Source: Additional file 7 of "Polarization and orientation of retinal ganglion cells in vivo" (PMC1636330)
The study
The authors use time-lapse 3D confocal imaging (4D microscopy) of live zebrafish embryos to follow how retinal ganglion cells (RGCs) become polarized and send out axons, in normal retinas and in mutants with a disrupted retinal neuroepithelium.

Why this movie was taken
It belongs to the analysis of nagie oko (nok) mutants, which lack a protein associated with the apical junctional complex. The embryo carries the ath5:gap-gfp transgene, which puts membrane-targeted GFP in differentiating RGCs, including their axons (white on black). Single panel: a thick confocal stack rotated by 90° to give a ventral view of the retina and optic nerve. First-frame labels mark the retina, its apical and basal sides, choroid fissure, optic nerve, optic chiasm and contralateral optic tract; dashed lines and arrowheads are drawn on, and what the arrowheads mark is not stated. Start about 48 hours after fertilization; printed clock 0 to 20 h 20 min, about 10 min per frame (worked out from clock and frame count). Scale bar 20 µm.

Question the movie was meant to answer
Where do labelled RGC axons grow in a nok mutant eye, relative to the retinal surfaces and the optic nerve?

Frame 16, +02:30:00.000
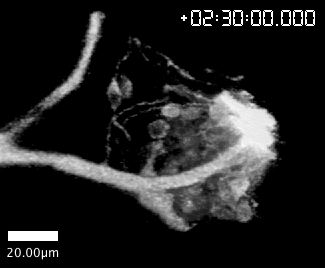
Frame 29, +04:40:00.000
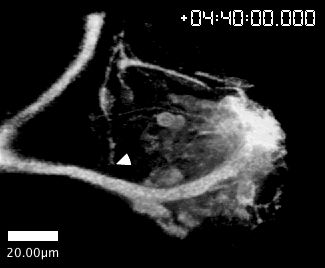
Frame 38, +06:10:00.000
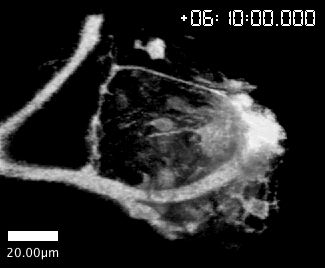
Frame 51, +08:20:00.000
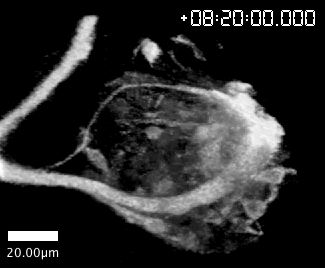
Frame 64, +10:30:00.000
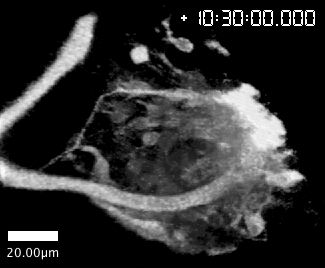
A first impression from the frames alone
One labelled cell may ride the misrouted axon shaft to the nerve, then let go just as the follower axons stall. Seen: a spindle sits near the apical bend from about 2:30 to 4:40. A swelling or dark-centred loop then appears progressively nearer the nerve (5:10, 5:40, 6:10), by rough eye estimate about 20 µm in 1.5 h. At 6:50-7:30 a teardrop body emerges from that same swelling. It stretches an arm over the kink (9:50-11:00), loses contact over about 12:00-12:20, rounds up and stays beside the nerve for hours. Inference: these notes, treated separately before, may be one body translocating along the axons at about growth-cone speed. Its release coincides with the front of the thickened fascicle splaying at the kink, and the fascicle later sends a side arm back toward it (13:30-13:50). It could be a displaced RGC, another ath5-lineage cell, or a phagocyte carrying labelled membrane. It might act as a bridge or guidepost for the axons, or the timing may be chance. Identity across the steps is not proven in projection.

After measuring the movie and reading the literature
A labelled cell slides down a misrouted axon
In one mutant fish eye, one labelled body on a misrouted nerve-fibre bundle appears to slide roughly 13-20 micrometres towards the optic nerve and become a teardrop-shaped cell that loses its visible link shortly before a thicker bundle arrives and stops; nothing shows that one causes the other.

The decisive tests cannot be run on this projection: no 3D stack, nuclear marker, lineage marker or ablation. What follows is one cell, one release and one stall in one embryo.

In this nok mutant eye, misplaced RGCs send axons over the outer retinal surface, and some reach the optic nerve outside the eye. From 2:20 to 4:40 a dark-centred spindle is parked on such an axon path. Over the next two hours it moves towards the nerve: 9.8 µm/h by hand-read centres, 6.3-7.6 µm/h by an automatic band fit. A neighbouring labelled cell drifts 1.9 µm/h and the nerve 0.3 µm/h. The moving band beats a stationary one and all 60 time-shuffles, though the best shuffle comes close (38.0 against 39.5).

Some measurements go the other way. The motion is stepwise, with a 7 µm jump at frames 40-41 after the body is hidden by bright axons, and another swelling on the other side of the shaft does not move at all. The place where the teardrop appears was dim before, and the places the spindle left became dim, which favours one body. I put identity at 0.7.

The teardrop brightens, stretches an arm over the kink and loses visible contact at 11:30-11:40, after earlier dips. The follower front reaches the kink at 12:00-12:20 and splays, but the shaft is already brightening as contact fails. An arm touches the cell again at 13:30 and a beaded link to the nerve is seen about 17:40-18:20. Thin pioneers had crossed before the arm existed. The sequence is seen; cause is untested, and the bridge or gate reading gets 0.07.

The best account is an ectopic RGC or related ath5-lineage cell whose soma follows an axon path towards the nerve. Passive towing by axon tension, two objects confused in projection, and a phagocyte remain. The nearest opened work is motor neurons whose somata slide along their axons out of the spinal cord without boundary cap cells (PMC2131750); only the setting and the later loss of contact would be new.

The source paper uses the movie to show that apical axons merge with the nerve and does not mention this cell. Figs 7, 9 and 10 do not describe it; Fig. 7c has an undiscussed round body beside an ectopic axon. None of four other movies shows the event, but none has the right view. A second body on the same fascicle stays put, so the slide is one of two.

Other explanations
(a) Two objects confused in projection: weak flank signal at f39, a 7 µm step at f40-41 and a bright stationary left-flank swelling, plus later brightening of the teardrop, are for it. Against: continuous band, teardrop site dim beforehand. About 0.25. 
(b) Passive carriage by tissue or shaft remodelling: the bend moves down and the landing point slides left. Neighbour 1.9 and nerve 0.3 µm/h rule out bulk drift as the whole cause; towing by axon tension remains. About 0.25. 
(c) The swelling is a growth cone or follower bundle: axons overlap it from f31 and the f34 fan looks like a growth cone. Against: a dim dark-centred ring beside the axon at f31-34 and f37-38, and a later free round cell. About 0.1. 
(d) Phagocyte with labelled membrane: rounds up and changes arms. Against: 2.5 h parked, smooth membrane label, rising signal. About 0.1. 
(e) For the release and stall: chance, or the arriving axons displace the arm. The upper shaft brightens from f69-71 as contact fails, and the tail was already thinning. Favoured over a gate. 
Rivals are not mutually exclusive.

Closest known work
Nearest opened: PMC2131750 (passages): without boundary cap cells, spinal motor neuron somata leave the CNS by apparently translocating along their axons into ventral roots. Same: soma follows axon towards a nerve exit. Different: neuron, species, cause. What is left as new: one possible case on an ectopic RGC fascicle outside the retina, with later loss of contact. 
PMC1636330 (opened): same movie; axons reported, cell not. 
PMC2988773 (opened, passages): mislocalised RGCs in has; dendrites, no soma travel in passages read. 
PMC4731751 (opened, passages): Six3-deficient fish, ectopic retinal tissue and misrouting; no single cell riding axons. 
PMC2238753, PMC4726805, PMC11790904, PMC5767219: abstracts only; motor neuron emigration or ectopic motor neurons, tension-driven somal translocation, and a retinal migration review. 
Ten title and abstract searches found no report of an ectopic RGC soma travelling along an extraretinal fascicle.

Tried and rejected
Per-frame automatic peaks jumped to the bend or nerve; the band fit is used instead. The first neighbour tracker locked onto the shaft and was replaced by a fixed-box one. The first contact measure was limited by shaft dimness and replaced; its cell-shape values are unreliable because of arrowheads and merging. Left flank as control: its best band is nearly stationary (-1.3 µm/h, 29.8 v 29.4 for zero speed), so the slide is on the right flank only. Frame jumps at 92 and 106 lie outside the slide and release. Growth-cone speed was not measured, so the reader's speed comparison is untested. The reader's 20 µm in 1.5 h is too fast against 6.3-9.8 µm/h.

